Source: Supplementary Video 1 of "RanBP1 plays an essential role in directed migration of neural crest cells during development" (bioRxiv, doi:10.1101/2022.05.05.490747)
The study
The authors work on cranial neural crest cells of the frog Xenopus laevis, which migrate as a group in the embryo. They use a morpholino (MO) to lower RanBP1, a protein of the nucleus-to-cytoplasm transport pathway, and examine migration in embryos and in culture.

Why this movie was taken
It is the ex vivo chemotaxis assay. Neural crest clusters cut from embryos are placed on a fibronectin-coated dish in front of a fixed bead coated with the chemokine SDF-1. Left panel: control MO. Right panel: RanBP1-MO. The label SDF-1 is printed at the top of each panel, presumably marking the bead side. Cells are shown in cyan and magenta; the colours are not explained for this movie, but the methods suggest membrane GFP (probably cyan) and nuclear RFP (probably magenta). Wide-field time-lapse, 20x objective, 18 °C, one picture every 5 min, 35 frames (about 170 min), played at 7 frames per second. No clock or scale bar is visible in the frames supplied.

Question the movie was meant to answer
How do control and RanBP1-MO neural crest clusters behave in the presence of an SDF-1 source?

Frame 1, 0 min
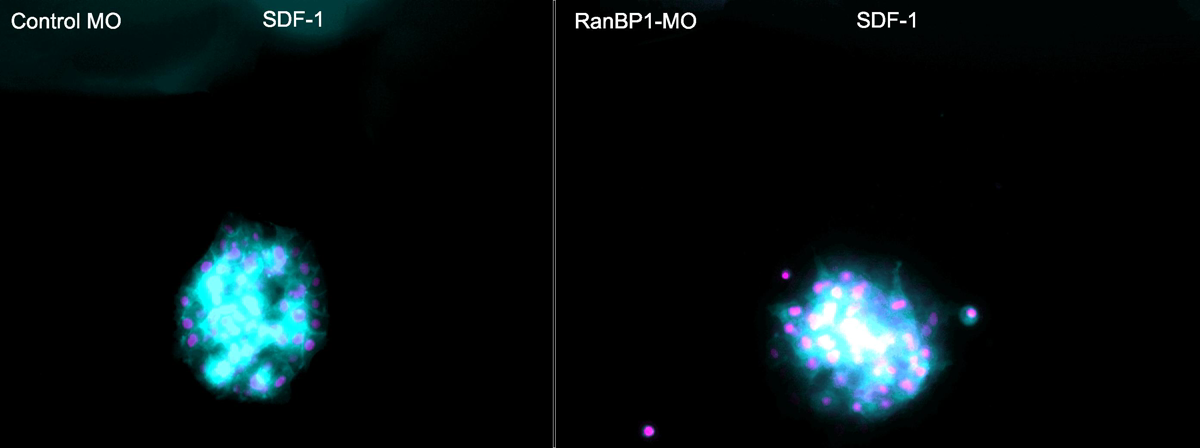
Cranial neural crest cells migrate as a cohesive but loosely bound group, and both explants here start as compact clusters that have already attached to fibronectin. In other work on Xenopus crest, integrins grip the fibronectin, while N-cadherin contacts suppress protrusions between neighbours, so Rac-driven lamellipodia form mainly at the free edge. SDF-1, sensed through the receptor Cxcr4, stabilises the protrusions facing its source, and the whole group moves that way. RanBP1 helps release cargo from nuclear export complexes and promotes GTP hydrolysis on Ran, so its loss could disturb the location of proteins needed for polarity or adhesion. The experiment asks whether the depleted cells can still turn an SDF-1 gradient into directed movement.

The control cells are piled up in the centre, where the probable membrane label is intense, and spread into a thin rim with separate nuclei and fine-edged lamellae. This rim surrounds the cluster, with a modest peak toward the bead, too little to establish polarity from one frame. The RanBP1-MO cells also adhere and extend thin, spiky processes, so depletion has not abolished attachment or protrusion. A few isolated cells or nuclei lie outside this cluster, possibly shed during dissection. Neither cluster has yet reached its source.

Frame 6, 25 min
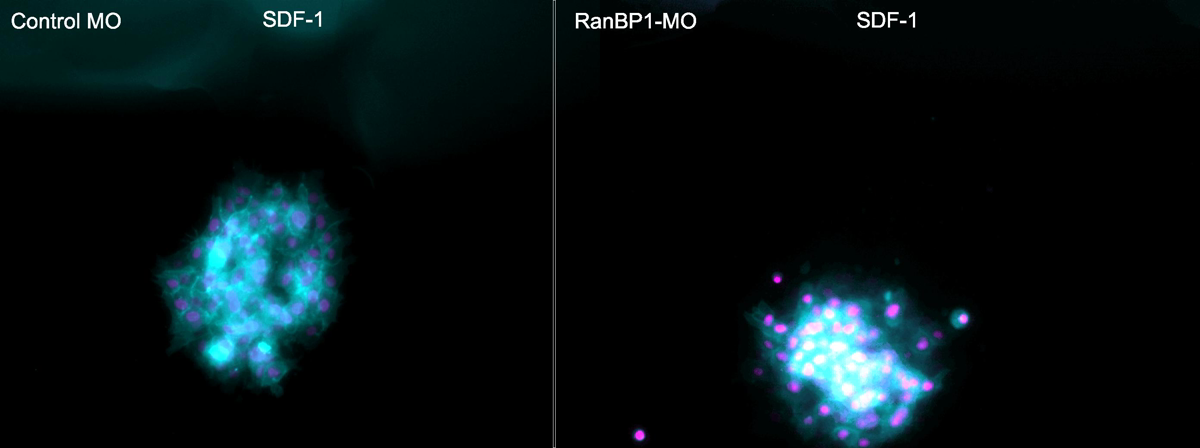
The control cells are turning a compact pile into a motile sheet that is already biased toward SDF-1. As they flatten onto the fibronectin, the dense centre thins and individual membrane outlines and nuclei become distinguishable, although some of the dimming may come from changing exposure. Broad lamellae form all round the free edge, including the flanks. Even so, the bead-facing edge and its nuclei advance steadily while the rear edge moves up only a little, so spreading and the beginning of translocation overlap. Chemokine-stabilised protrusions at the front probably produce this asymmetry.

The RanBP1-MO cells remain heaped and make no headway. Relative to the isolated cells, which share a small drift, their cluster shifts slightly away from the bead. Nuclei at its margin move apart, so the cells are motile, but a thin process that pointed toward the bead for about 20 min is gone by 25 min. This suggests poor stabilisation of protrusions, though a weaker gradient at greater bead distance could also contribute.

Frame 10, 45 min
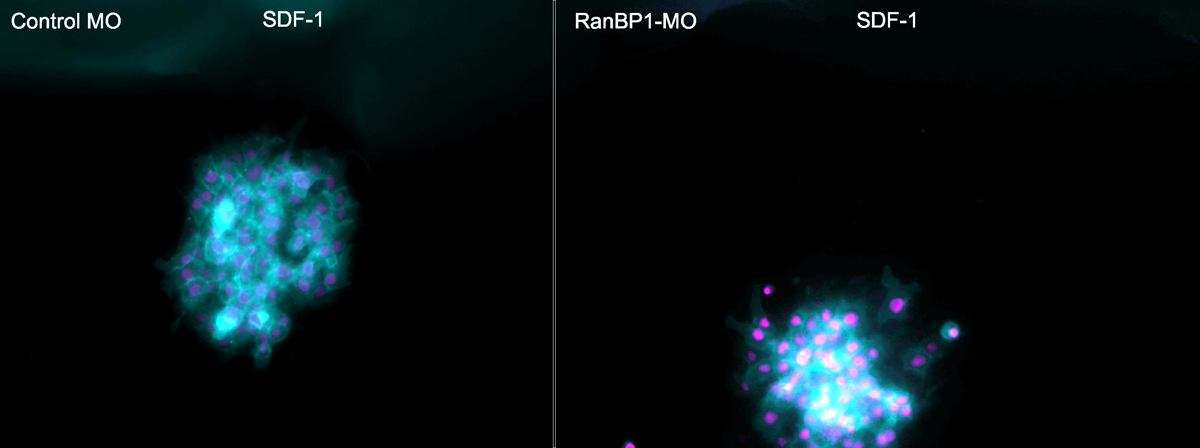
The control cluster has gone from spreading to translocating: its rear now follows its front, as expected when adhesions release behind while new ones form ahead. The whole field also drifts beadward by about 1.5 nuclear diameters, mostly after 35 min, which is nearly half of the rear's apparent gain. With that removed, bead-facing nuclei still advance about two and a half diameters and the rear about one and a half to two, so the movement is real and the front still gains most. The cells keep neighbours around small internal gaps, so contacts are loose but cohesive, and the rear tapers. In other work, contraction of an actomyosin cable at the crest's rear helps push the group (PMC12822358); tapering would fit, but actomyosin is not labelled here.

The RanBP1-MO cluster makes no net progress. Its displacement away from the bead is now largely shared with the isolated cells, so it is mostly drift rather than repulsion. Its upper heap loosens, and one edge cell crawls outward and beadward behind a broad lamella. Depleted cells can therefore still build lamellae; what seems lacking is their coordination across the group, although this bead may be farther away.

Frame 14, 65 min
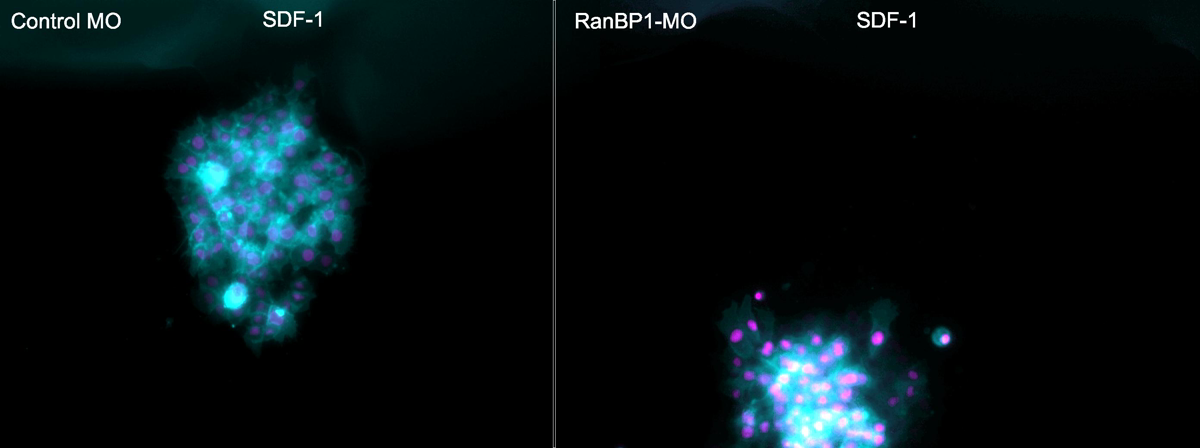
The control crest is polarising further: the front gains far more ground than the rear, so the cluster stretches toward SDF-1. One part of the leading edge grows from a thin process into a lobe, and by 65 min a nucleus lies near its tip, so a cell body has followed the protrusion. The long process on the rear flank has largely retracted by then, consistent with protrusion becoming concentrated at the front. One bright mass disperses into the sheet. At the rear, a bright cell with a single large nucleus draws itself into a ball by 65 min, as cells do on entering mitosis, though weakened adhesion alone could look similar. The rear lobes lag across a narrowed neck but stay attached.

The RanBP1-MO cluster now recedes from the bead by clearly more than the isolated cells drift, so drift alone no longer explains its displacement. The edge cell that had crawled beadward is also drawn back, although its lamella still faces the bead. Contact with the group may be pulling it in; other margin cells spread sideways. The cluster's far side is out of view, so contraction cannot be separated from whole-group retreat.

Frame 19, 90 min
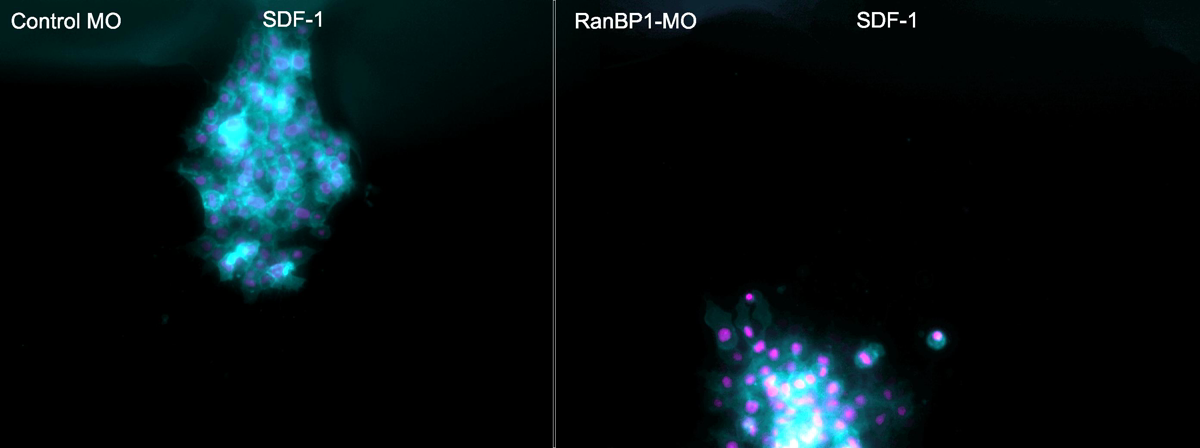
The control crest is now moving as a polarised stream. Several cells with nuclei have filled in behind the narrow leading lobe and widened it into a tapering column that reaches the edge of view. The rear lobes also advance well beyond background drift, so adhesions there are evidently releasing. A flank cell extends a pointed process from about 75 to 85 min, then pulls it back by 90 min, leaving small fragments, probably torn retraction fibres, as its neighbours compact. Off-axis protrusions thus still form but do not last. The rounded rear cell divides: its single nucleus at 70 min is two within one body at 75 min, the body is paired by 80 min, and the daughters respread by 90 min. Its rounding was therefore mitotic, and it divides without leaving the group.

The RanBP1-MO heap withdraws a little further while the isolated cell barely moves along the bead axis. The edge cell facing SDF-1 is pulled back as its lamella thins, then rounds up by 90 min without it. Its nucleus is a compact bar by then, so it may be entering mitosis, and its lost lamella need not be a polarity defect. Cells on the opposite margin keep lamellae and hold their ground, so the group lacks coordinated beadward traction rather than any ability to protrude.

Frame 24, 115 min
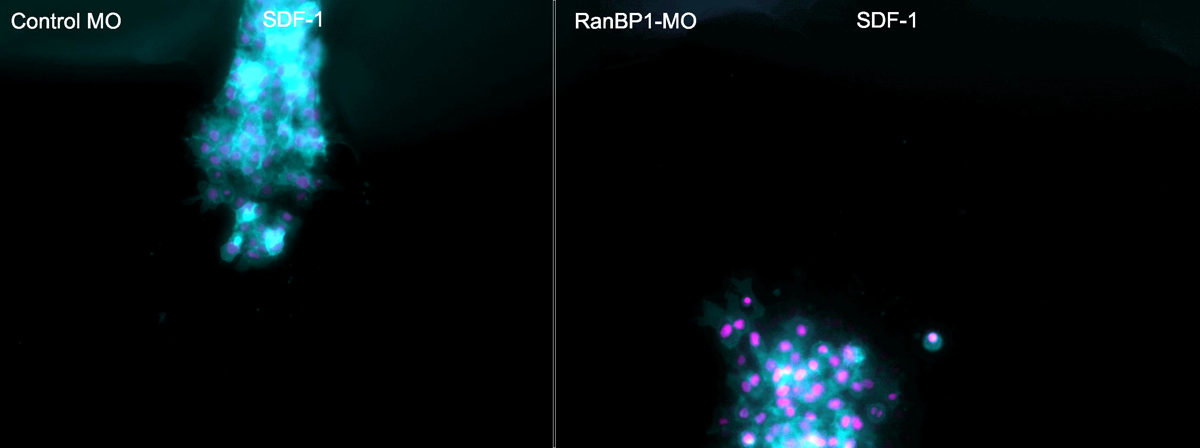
The control crest keeps streaming toward SDF-1, but unevenly: a bright mass in its middle travels roughly twice as far as the rear tip. Flank cells are drawn inward while the column thickens at the edge of view, so cells are converging behind the leaders. Intense membrane label there suggests stacking, since the background hardly brightens. A curved thread beside one flank was already there, in the same place on the dish, before the cells arrived, so it is part of the culture surroundings and not a retraction fibre. Rear cells still send processes sideways and lag until a narrow bridge holds them, a loose contact resisting traction from ahead. The two daughters of the rear division move apart and keep advancing with the rear lobe, so division costs the group no cells.

The RanBP1-MO retreat has stopped. The heap thins and its bead-facing nuclei edge forward about one nuclear diameter, mainly by 100 min, while the isolated cell stays put. The rounded edge cell shows two nuclei by 95-100 min where there had been one, so it has probably divided, although nuclear break-up in a dying cell is possible; the pair stays round and settles back against the margin. This looks like slow spreading rather than chemotaxis: lamellae persist on one side without net advance. The earlier recoil was therefore temporary, which argues against sustained repulsion.

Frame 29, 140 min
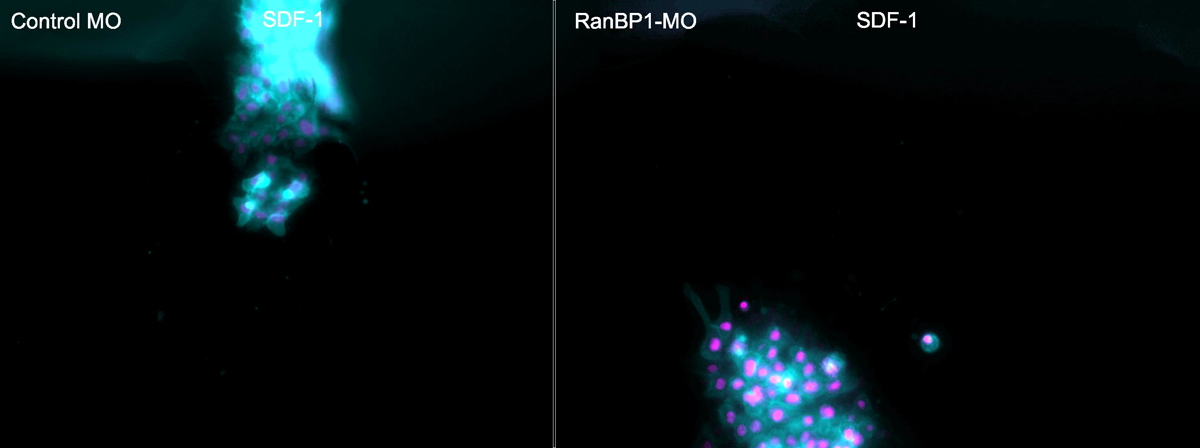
The control crest is clearing its back half toward SDF-1. The bead-side stack brightens as cells pile in, leaving a thinner sheet in which single outlines and nuclei show. A bright flank clump blurs from about 125 min, so these cells probably lift off the dish or ride over others. The opposite flank juts out farthest at about 120 min, then is drawn in step by step. The rear group's trailing edge barely moves in the first 5 min, then follows steadily at about two-thirds of a nuclear diameter per 5 min, despite broad lamellae facing away from the bead. Its bridge thins to a faint link or gap, so attraction may now matter more than pulling.

The RanBP1-MO cluster shifts sideways by one to two nuclear diameters, without advancing beadward, while the isolated cell hardly moves. One margin lamella gives way to two long processes by 130 min. They persist, but nearby nuclei do not follow, so protrusions can last without producing useful traction.

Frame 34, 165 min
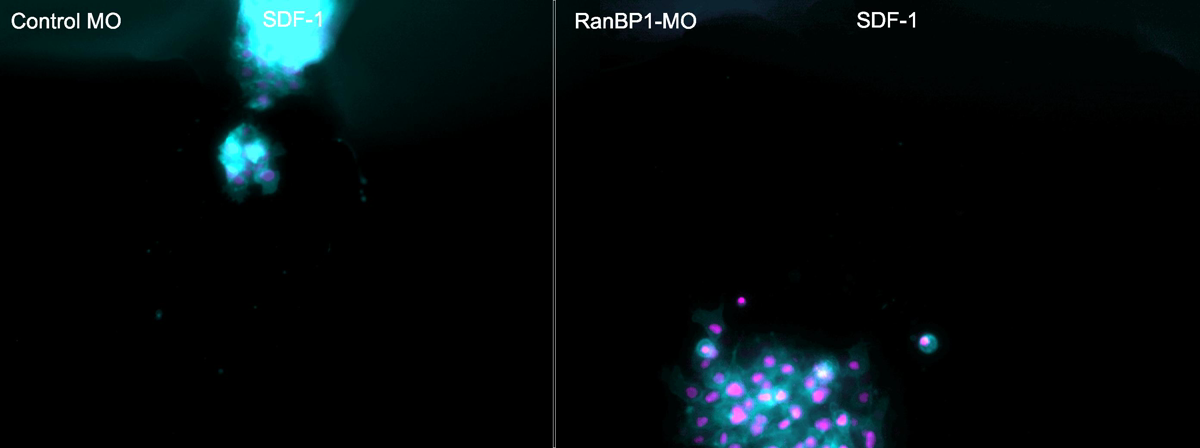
The control crest's rear group now travels toward SDF-1 without visible attachment to the main stream. A single linker cell holds the two together: its nucleus sits at the rear group's tip at 150 min, it stretches between them at 155 min, and by 160 min it has joined the main group, leaving a clear gap. The small group's rear edge slows to about half its pace from 145 to 155 min while its cell bodies keep moving, and after release the whole group speeds up to about one nuclear diameter per 5 min. Faster movement without the link supports the group's own chemotaxis over towing, although mutual attraction between crest cells (known from other work, through C3a; PMC3272547) could also contribute. The main group draws in its flank processes by about 160 min and keeps tapering as its cells clear the view.

The RanBP1-MO cells spread sideways, while their bead-facing nuclei fall back one to two nuclear diameters; the isolated cell stays put. Of the two long processes, one is gone by 155 min as its cell rounds up, its nucleus briefly bar-shaped, so it may be entering mitosis. The other shortens and broadens into a lamella by 165 min. A new pointed process on the other flank is long at 150 min and shortened by 155 min. Protrusions keep being remade but none leads the group.

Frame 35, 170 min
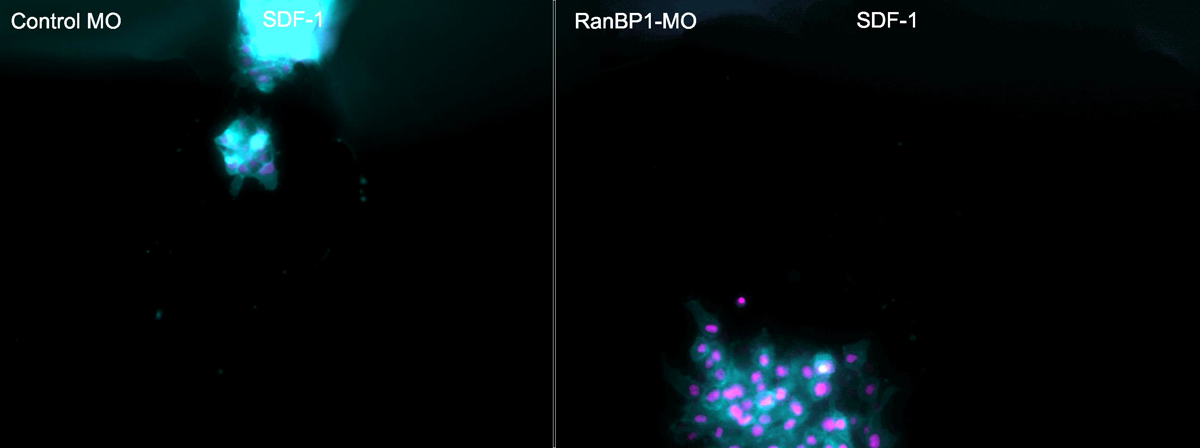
The control crest finishes as two independently moving groups. The main group's tail cell advances beadward by about two nuclear diameters, while nuclei in the rear group gain only about half of one and fixed specks hold still, so the gap between tail and cell bodies widens. Faint pointed lamellae now lead the rear group's bead-facing side. Its cells still trail two processes, one narrowing to a strip as the bodies move forward, probably a rear adhesion releasing slowly. Moving without a link fits chemotaxis, but attraction to the main group is not excluded.

The RanBP1-MO cells rearrange without net advance. The corner cell's lamella narrows and still finds no following nucleus. Where the rounded cell beside it stood, two nuclei now lie in flatter, adjoining outlines, so it has probably divided and respread rather than come away. The round isolated cell vanishes, probably detached. Depleted cells still adhere, protrude and probably divide but, bead distance aside, show no sustained collective chemotaxis.

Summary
Cranial neural crest cells turn an external gradient into group movement: in other work, SDF-1 stabilises protrusions facing its source while cell contacts restrict protrusions elsewhere (PMC2913244). The control cluster spreads on fibronectin with a bias toward SDF-1 by 25 min and, beyond a field drift of about 1.5 nuclear diameters, translocates as a whole by 45 min. It elongates around a leading lobe by 65 min and reaches the bead-side edge of view as a tapering stream by 90 min; one rear cell divides on the way (75-80 min). Its cells then pile up there (115-140 min), and the rear group separates between 155 and 160 min but keeps advancing to 170 min.

The RanBP1-MO cluster also adheres and makes lamellae and spikes. It moves away from the bead until about 90 min, nearly half of this being shared drift, and its beadward edge cell loses its lamella and rounds up, probably to divide. The cluster then thins and spreads, mainly sideways. Of two long processes seen by 130 min, one is lost by 155 min as its cell rounds up and the other broadens into a lamella by 165 min. Its cells remain motile without sustained beadward progress.

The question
The movie clearly shows different behaviour in these two clusters: control crest migrates collectively toward SDF-1, whereas RanBP1-MO crest protrudes, rearranges and spreads without net approach. Control frames at 0, 45, 90 and 140 min show the advance; RanBP1-MO frames at 90 and 170 min show most of its bead-facing nuclei about three nuclear diameters farther from the source than at the start, after drift is removed.

It only partly answers whether RanBP1 is needed for chemotaxis. There is one cluster per condition. A rounded, out-of-focus body under the control's label is probably its bead, but none can be identified for the depleted cluster, which may sense a weaker gradient and leaves the view in part. Poor sensing, polarity, traction or health remain possible. In the study's movies without a bead, the depleted cluster spreads more slowly and a single depleted cell stays round and almost in place while a control cell crosses its field, so a general motility or polarity defect probably contributes. In cortical neurons RanBP1 sets cytoplasmic levels of the polarity kinase LKB1 (PMC6137820), a possible route not tested here. A rescue is needed to establish specificity.

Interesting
First, the separated control rear group keeps moving beadward from 160 to 170 min, by about two nuclear diameters. A few cells may suffice for chemotaxis, or the main group may attract them. I am confident of the movement, not its cause. Cutting the link by laser, with Cxcr4 or C3a receptor blocked, would test this.

Second, RanBP1-MO cells recoil, then spread without advancing, and their processes do not carry nearby nuclei forward. Adhesions may couple poorly to contraction. Confidence is moderate for the behaviour and low for the mechanism; drift contributes early. Traction force microscopy with paxillin and Rac reporters, at matched bead distances, would help.

Third, two RanBP1-MO edge cells round up just as their protrusions disappear, and each is followed by two nuclei where there was one. Some protrusion loss may thus be mitotic rather than a polarity failure. Confidence is high for the control division and moderate for these two, where nuclear break-up is an alternative. Scoring protrusion lifetime only in non-dividing cells, with a histone marker, would separate the two. The nuclear label is too saturated in the depleted cells to say anything about import.

